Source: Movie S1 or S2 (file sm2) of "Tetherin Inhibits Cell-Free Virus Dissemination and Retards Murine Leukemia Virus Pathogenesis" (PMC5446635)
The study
The authors use live imaging of cultured cell monolayers, and transgenic mice, to test how tetherin, a membrane protein known to hold budding enveloped virions at the cell surface, affects virus spread by cell-free virions and between touching cells.

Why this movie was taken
It compares vesicular stomatitis virus carrying GFP (VSV-GFP) in four NIH 3T3 mouse fibroblast cultures. Green is GFP made by infected cells; uninfected cells are not labelled. Upper left: unmodified cells, liquid medium. Upper right: same cells under agar, which limits virion diffusion. Lower left: cells stably expressing mouse tetherin. Lower right: cells stably expressing human tetherin. Infection was at MOI 0.0001; medium or agar was added after 1 h, and individual GFP-positive cells were centred in the field when found over the next 6 to 8 h. Images were taken every 10 min, for 24 to 40 h (text) or 2 days (legend). No clock or scale bar is visible in the supplied frames.

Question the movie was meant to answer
How does VSV-GFP infection spread through a monolayer over time, and does an agar overlay or tetherin expression change where or how fast it spreads?

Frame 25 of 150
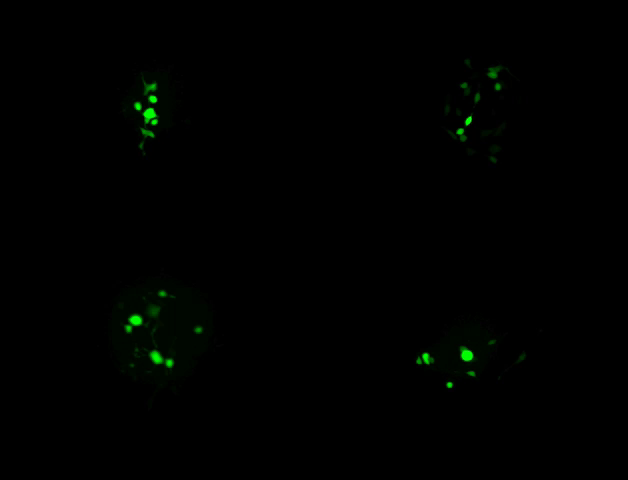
Vesicular stomatitis virus enters a fibroblast by endocytosis, copies its RNA genome in the cytoplasm and buds from the plasma membrane. GFP is made from the viral genome, so its brightness reports viral gene expression rather than virions. New virions can drift through the medium or pass directly to a touching neighbour. Agar restricts drift, while tetherin, anchored in the membrane at both ends, can hold budding virions on the producer cell. Comparing the four cultures probes how far spread depends on release.

Each culture now holds a small local focus a few cells across. Unmodified cells in liquid, those under agar and human-tetherin cells each began with one lit cell in the first frame, and a second cell lit beside it about 1.5 to 2 h later. The mouse-tetherin focus began with two or three dim, spread cells that lit together within the first 1.5 h, so its founder is less certain. Start times therefore differ by little more than an hour, although the human-tetherin founder was already the brightest.

By now the unmodified cells in liquid form a compact cluster around a very bright cell. Under agar, many positives are dim and still spindle-shaped, which suggests a recent wave of infection. Mouse-tetherin cells are about as numerous as those in liquid but more widely spaced, with thin processes between some of them; human-tetherin positives are few. Some tetherin cells are bright and rounded, probably with advanced cytopathic effect as viral M protein shuts down host gene expression. Gaps may contain unlabelled uninfected cells or cells too early in infection to detect. Foci this small do not yet show an effect of agar or tetherin.

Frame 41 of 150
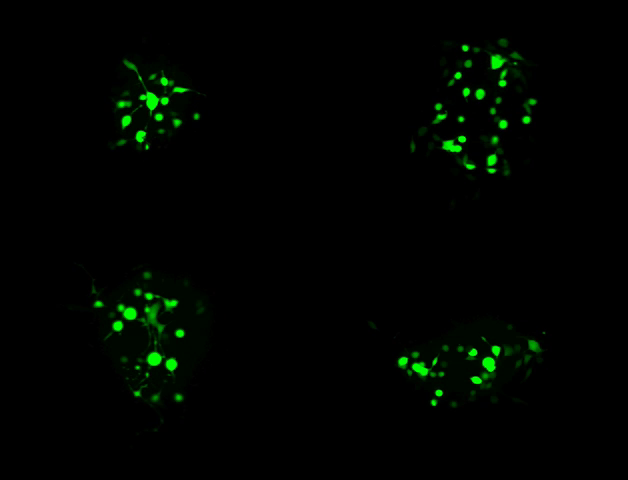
A further round of infection becomes visible in all four cultures, and each focus grows by recruiting cells inside it and at its rim. Under agar, the dim spindle-shaped cells brighten and many round up, supporting the earlier reading of a recent wave, while fainter cells begin to appear beyond them. In the human-tetherin culture few cells are added at first; then many dim cells light up around the established producers.

An outlying spindle cell there retracts into a bright sphere and later empties into a neighbour, probably by fusion. The sphere disappears between two frames, and in that same 10 min a broad, spread cell directly beside it lights up; the light in that spot rises rather than being lost, as it would be after lysis or detachment. VSV G at the cell surface can merge touching cells within 1 to 2 min once triggered by low pH (PMC6045571), so one frame is long enough, although coincident infection of the spread cell remains possible.

Because GFP lags entry, the newly lit cells were mostly infected hours earlier. Neither tetherin nor agar has stopped transmission, and the focus in liquid stays compact, so spread is mostly short-range even where virions can drift. Long processes from its bright central cell reach towards other infected cells and could aid contact transfer, but virions released nearby would produce the same pattern.

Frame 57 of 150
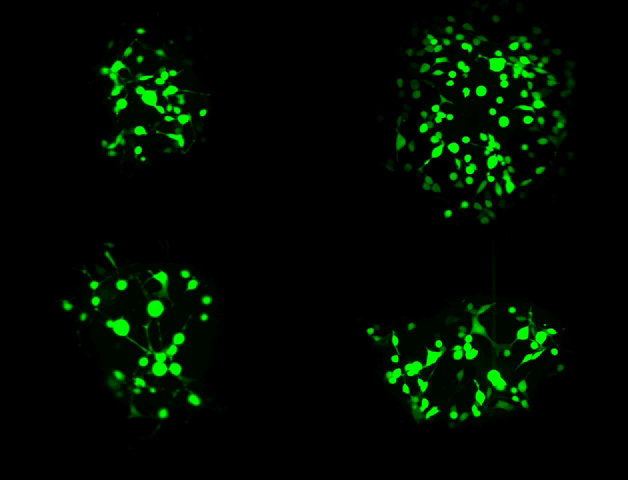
Infection accelerates most under agar, where successive waves of cells switch on viral GFP in a broad, roughly circular front. Cells that were faint at its edge now shine and often round up, and a new ring of dim cells lies beyond them, so brightness probably tracks time since infection. The infected area under agar grows about 3.6-fold here. The agar therefore permits efficient local transfer, through contact or virions crossing short gaps beneath it; long-range drift is unnecessary.

Human-tetherin cells follow closely, with infected area rising about 3.3-fold. Long, curved processes appear among them before a nearby broad cell brightens, a possible contact route, though the images cannot show virus crossing.

Unmodified cells in liquid and mouse-tetherin cells gain infected area at almost the same, slower pace, each roughly doubling it. The liquid focus fills in densely and widens by nearly half in radius. The mouse-tetherin focus already spans a wider area with a similar number of positives, because its cells are sparser and many are large bright spheres joined by threads. Mouse tetherin thus shows no clear delay in local spread so far, which would fit transfer that does not need virions to leave the producer; one focus per condition keeps that tentative.

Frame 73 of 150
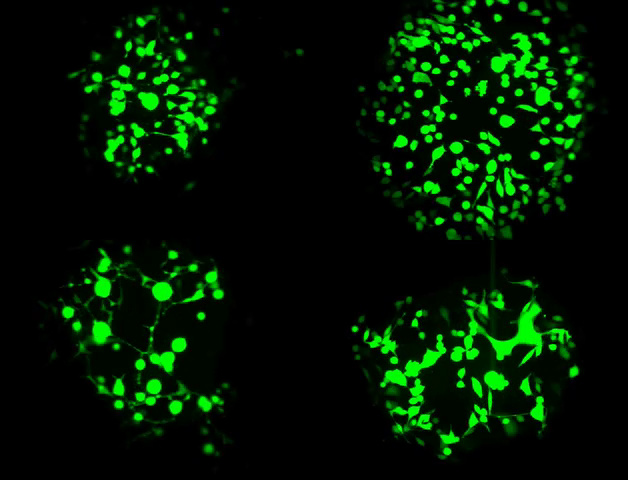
Infection in the liquid culture now escapes its compact focus. Unmodified cells switch on viral GFP all around the rim, and at least two isolated cells, first detectable within 10 to 20 min of each other, brighten steadily beyond it; the farther one starts roughly ten rounded-cell widths from the rim. Virions drifting through the medium probably seeded them, since two independent slow-starting founders so close by would be rare at this MOI. No such outlier appears in the other three cultures. Under agar the front advances as a continuous rim, but it now meets the edge of the field, so its size is underestimated. One sphere near its centre breaks into a cluster of blebs, suggesting apoptosis.

Both tetherin foci also advance as contiguous rims and remain wider than the liquid focus. Mouse-tetherin cells add infected area almost as fast as cells in liquid, mostly at the periphery. A spread cell there retracts against a large sphere, and the two become one larger body. Beaded threads remain as cells round, so many processes noted earlier may be retraction fibres rather than new outgrowths. Human-tetherin cells light up widely, and several appear to join into a giant branched mass. Without a membrane marker overlap remains possible, but with the earlier emptying of a sphere into its neighbour fusion is the likelier reading.

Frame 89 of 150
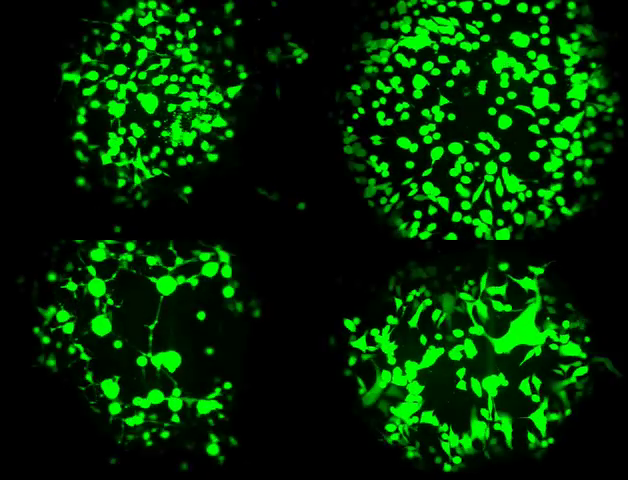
Liquid-borne spread now founds new foci, and only in unmodified cells. The far satellite recruits neighbours into a small cluster, and further isolated cells switch on viral GFP beyond the rim, some about ten cell widths away. Nearly all lie on the same side of the focus. Slow medium flow may have carried the virions that way: for adenovirus, such microflows turn round plaques into comets (PMC4863613). Within the main focus, infected cells break into many small GFP-containing fragments, probably apoptotic bodies or lytic debris.

Under agar, the front keeps advancing through contiguous cells without satellites, while cells behind it stay bright and rounded.

Both tetherin cultures likewise lack distant satellites; their new positives lie within about two cell widths of the rim. Their contiguous fronts nevertheless reach farther from the centre than the liquid one. This is the pattern expected if tetherin holds virions back from the medium while leaving local transfer open, and it resembles the effect of agar. Mouse-tetherin cells recruit along the lateral rims, but the liquid culture now overtakes them in number of positives. Their interior stays largely dark apart from a few isolated spheres, one newly lit, suggesting that many cells there have retracted, fused or detached rather than escaped infection. A large sphere joins a neighbouring mass, consistent with fusion. In the human-tetherin culture, broad rim cells light up, and the giant branched mass thickens while one long arm thins, consistent with a contracting syncytium.

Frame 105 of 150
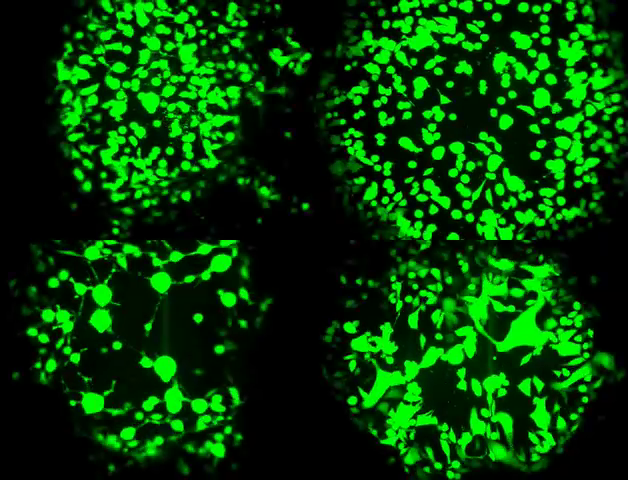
Cells carrying virus from separate foci now close the gaps between them. In liquid, unmodified cells switch on viral GFP throughout the main focus and around the satellites, which begin to link up with it. Each satellite, probably founded by drifting virions, thus starts another short-range wave, so the two routes multiply.

Under agar, cells behind the front change little, while faint new positives still appear beside infected cells at its visible edge.

Mouse-tetherin cells recruit mainly along the lower and lateral rims. Near the lower rim, a spread cell brightens, contracts and joins a neighbour as one larger body; another draws in against a large sphere and disappears into it. Repeated mergers strengthen the case for fusion, although engulfment or overlap remains possible. A beaded thread between two large bodies breaks and shortens, as a tensed retraction fibre would.

Human-tetherin cells fill the rim, and a second branched mass brightens. The giant mass now appears joined to cells above it, so it may still be incorporating neighbours rather than only contracting.

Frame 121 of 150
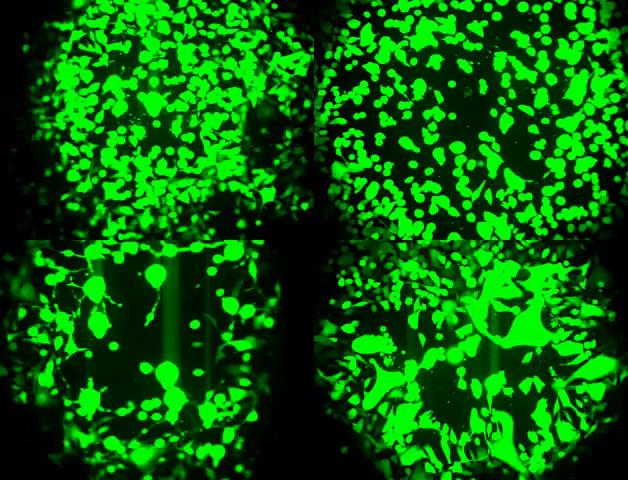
Late infection in liquid turns separate foci into one nearly continuous field. Unmodified cells between the main focus and its satellites switch on viral GFP, leaving only a dim pocket between them, while faint new positives appear beyond the opposite rim. Virions that drifted earlier have probably widened the area now being filled by short-range spread. Two sudden steps in all cultures look like short pauses in recording, so the pace here is partly exaggerated.

Under agar, new expression is confined to the visible edge. Behind it, established cells mostly persist, with scattered fragments suggesting some are dying.

Mouse-tetherin cells now recruit along both sides and densely along the lower rim, always next to infected cells, although the liquid culture pulls further ahead in positives. The interior remains mostly dark; its vertical streaks are detector smear from bright cells. A beaded strand between two large bodies breaks, and the small cells strung along it are hauled towards one of them. They stay separate small spheres rather than merging, as cells pulled in by a shortening retraction fibre would, so contact between rounded cells does not always end in fusion.

Human-tetherin cells continue to spread outward. The giant mass thickens where it meets cells above, and a branched cluster rounds into one smooth body, favouring continued fusion there, although saturated signal could hide boundaries.

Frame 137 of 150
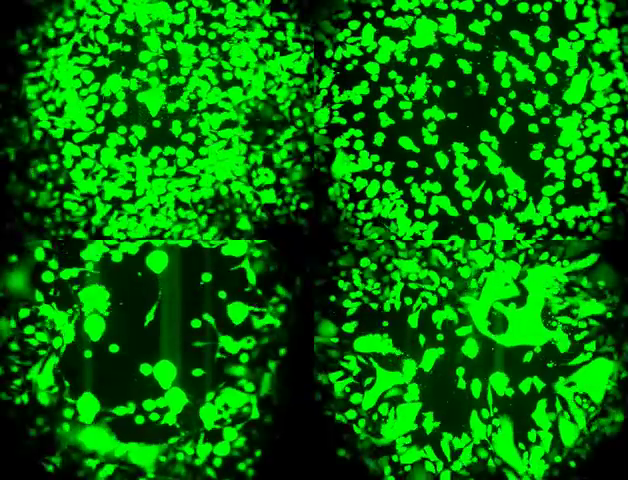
Cell destruction now catches up with spread. In the mouse-tetherin culture, the large sphere at the upper left loses its processes, swells abruptly into a ragged body, then crumbles at its margin, probably by blebbing and lysis of a multinucleate cell. Two neighbouring bodies on the right become one, again as fusion would predict, and a spiky cell at the lower left draws in its fibres and rounds. Along the lower rim, many small positives give way quite suddenly to a smooth, out-of-focus mass with a dark gap beside it; infected cells have probably contracted together or peeled off the dish, so fewer distinct cells there need not mean less infection.

Unmodified cells in liquid fill most of the remaining pocket and light up farther beyond the opposite rim. Under agar, the established cells mostly persist, though some become ragged and shed fragments.

Human-tetherin cells keep spreading virus outward. The giant mass thickens around a rounded, dim gap and sheds debris at its edge, while another mass at the outer rim broadens, suggesting that fusion and breakdown now overlap.

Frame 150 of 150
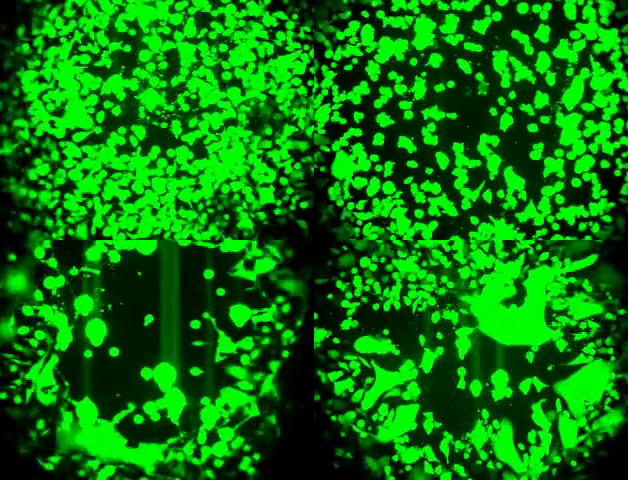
Fusion, retraction and cell death now reshape the tetherin cultures as much as new infection does. The ragged mouse-tetherin body sheds droplets and shrinks to a small, smooth sphere, so it was blebbing and partly breaking up rather than lysing outright. A large sphere moves up against the masses at the upper edge of the field, where merging cannot be told from leaving the view, while the spindle cell below shortens along its beaded thread and rounds up. Rim cells there continue to light up. In the human-tetherin culture, the giant mass closes its rounded gap and becomes smoother, as a contracting syncytium would, though saturation may hide boundaries.

Unmodified cells in liquid nearly fill the pocket and extend the far rim, while some central cells fragment. Under agar, little changes apart from scattered breakup.

Overall, local spread needs no long-range drift, and distant satellites arose only among unmodified cells in liquid. Agar and both tetherins left a single contiguous focus, as expected if each keeps virions from travelling far. Neither tetherin stopped transmission or slowed the outward front relative to unmodified cells in liquid before satellites joined that focus; mouse-tetherin cells yielded fewer distinct positives later, but fusion and cell loss lower that count too. One focus per culture and cropped fields prevent a firm rate comparison.

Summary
VSV enters fibroblasts, replicates in the cytoplasm and buds from the plasma membrane. GFP made from viral genomes shows, after a lag, which cells are infected. Times assume one frame per 10 min; short recording pauses near frames 107 and 120 make later ones minimum values. Three cultures start from one lit cell at frame 1 and the mouse-tetherin one from two or three dim cells by frame 9; each holds a small focus at frame 25 (about 4 h). By frame 57 (9 h), waves of dim, spread cells have brightened and often rounded, most extensively under agar, where a contiguous front advances. From frames 60–62 (10 h), isolated cells light up well beyond the focus of unmodified cells in liquid, probably seeded by drifting virions. They grow into satellites, mostly on one side, and begin to join the focus by frame 105. No comparable satellites form under agar or in either tetherin culture, whose foci spread as contiguous fronts. Human-tetherin cells form large branched masses, probably syncytia; mouse-tetherin cells form large spheres around a mostly dark interior. By frame 150 (at least 25 h), infection fills most of the liquid field, while rounding, fragmentation and probable fusion reshape the tetherin cultures.

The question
The movie gives a clear pattern but not firm rates. Infection spreads mainly through successive nearby cells (frames 25–89). Agar does not slow this: its front is the widest by frame 57 and stays contiguous. Satellites up to about ten cell widths from the rim arise only in unmodified cells in liquid (frames 60–97). The paper's companion movie of the same four conditions shows the same contrast: several distant liquid satellites, none under agar, and at most an occasional nearby outlier with tetherin. Tetherin, like agar, therefore probably limits distant seeding while leaving local transfer open. Local fronts are not visibly slowed: at frame 73 the mouse- and human-tetherin foci are about 1.2 times as wide as the liquid one. Mouse-tetherin cells match liquid in positives at frame 57 (about 34 each) but fall behind later (about 85 against 121 at frame 89), partly perhaps because cells fuse or are lost. In the companion movie both tetherin foci start later, so timing varies. One focus per condition, cropped fields and the impossibility of separating contact from very short-range diffusion limit the conclusion.

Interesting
1. Tetherin cultures form the largest merged bodies, here and in the companion movie. As early as frames 37–38, a bright human-tetherin sphere vanishes as a spread neighbour lights up, probably by fusion. VSV G fuses cells within minutes at low pH (PMC6045571). Retained virions or surface G might promote this, or these lines may simply be more fusogenic. Fusion is likely; its link to tetherin is speculative. Mix cells carrying different cytoplasmic dyes, stain membranes and nuclei, and compare several clones, tetherin knockdown and buffered medium.

2. Liquid satellites lie mostly on one side of the focus (frames 73–97), and also in the companion movie. Slow medium flow could carry virions, as it shapes adenovirus comets (PMC4863613); confidence is low to moderate. Track inert beads in the medium, rotate the dish and see whether the satellites' direction follows.

3. The mouse-tetherin interior stays mostly dark while positives surround it (frames 89–150). Cells may have retracted, fused or detached, or survivors may resist infection through interferon. I favour cell loss, with low to moderate confidence. Label all nuclei and the membrane before infection, add a death dye, and block interferon signalling.

4. Beaded threads link rounded cells; some break, shorten or haul small cells along (frames 89–150). They are probably retraction fibres, but could carry virus; confidence is moderate for retraction and low for transport. Image labelled virions with membrane and actin, then sever individual threads by laser and see whether the connected recipient still becomes infected.

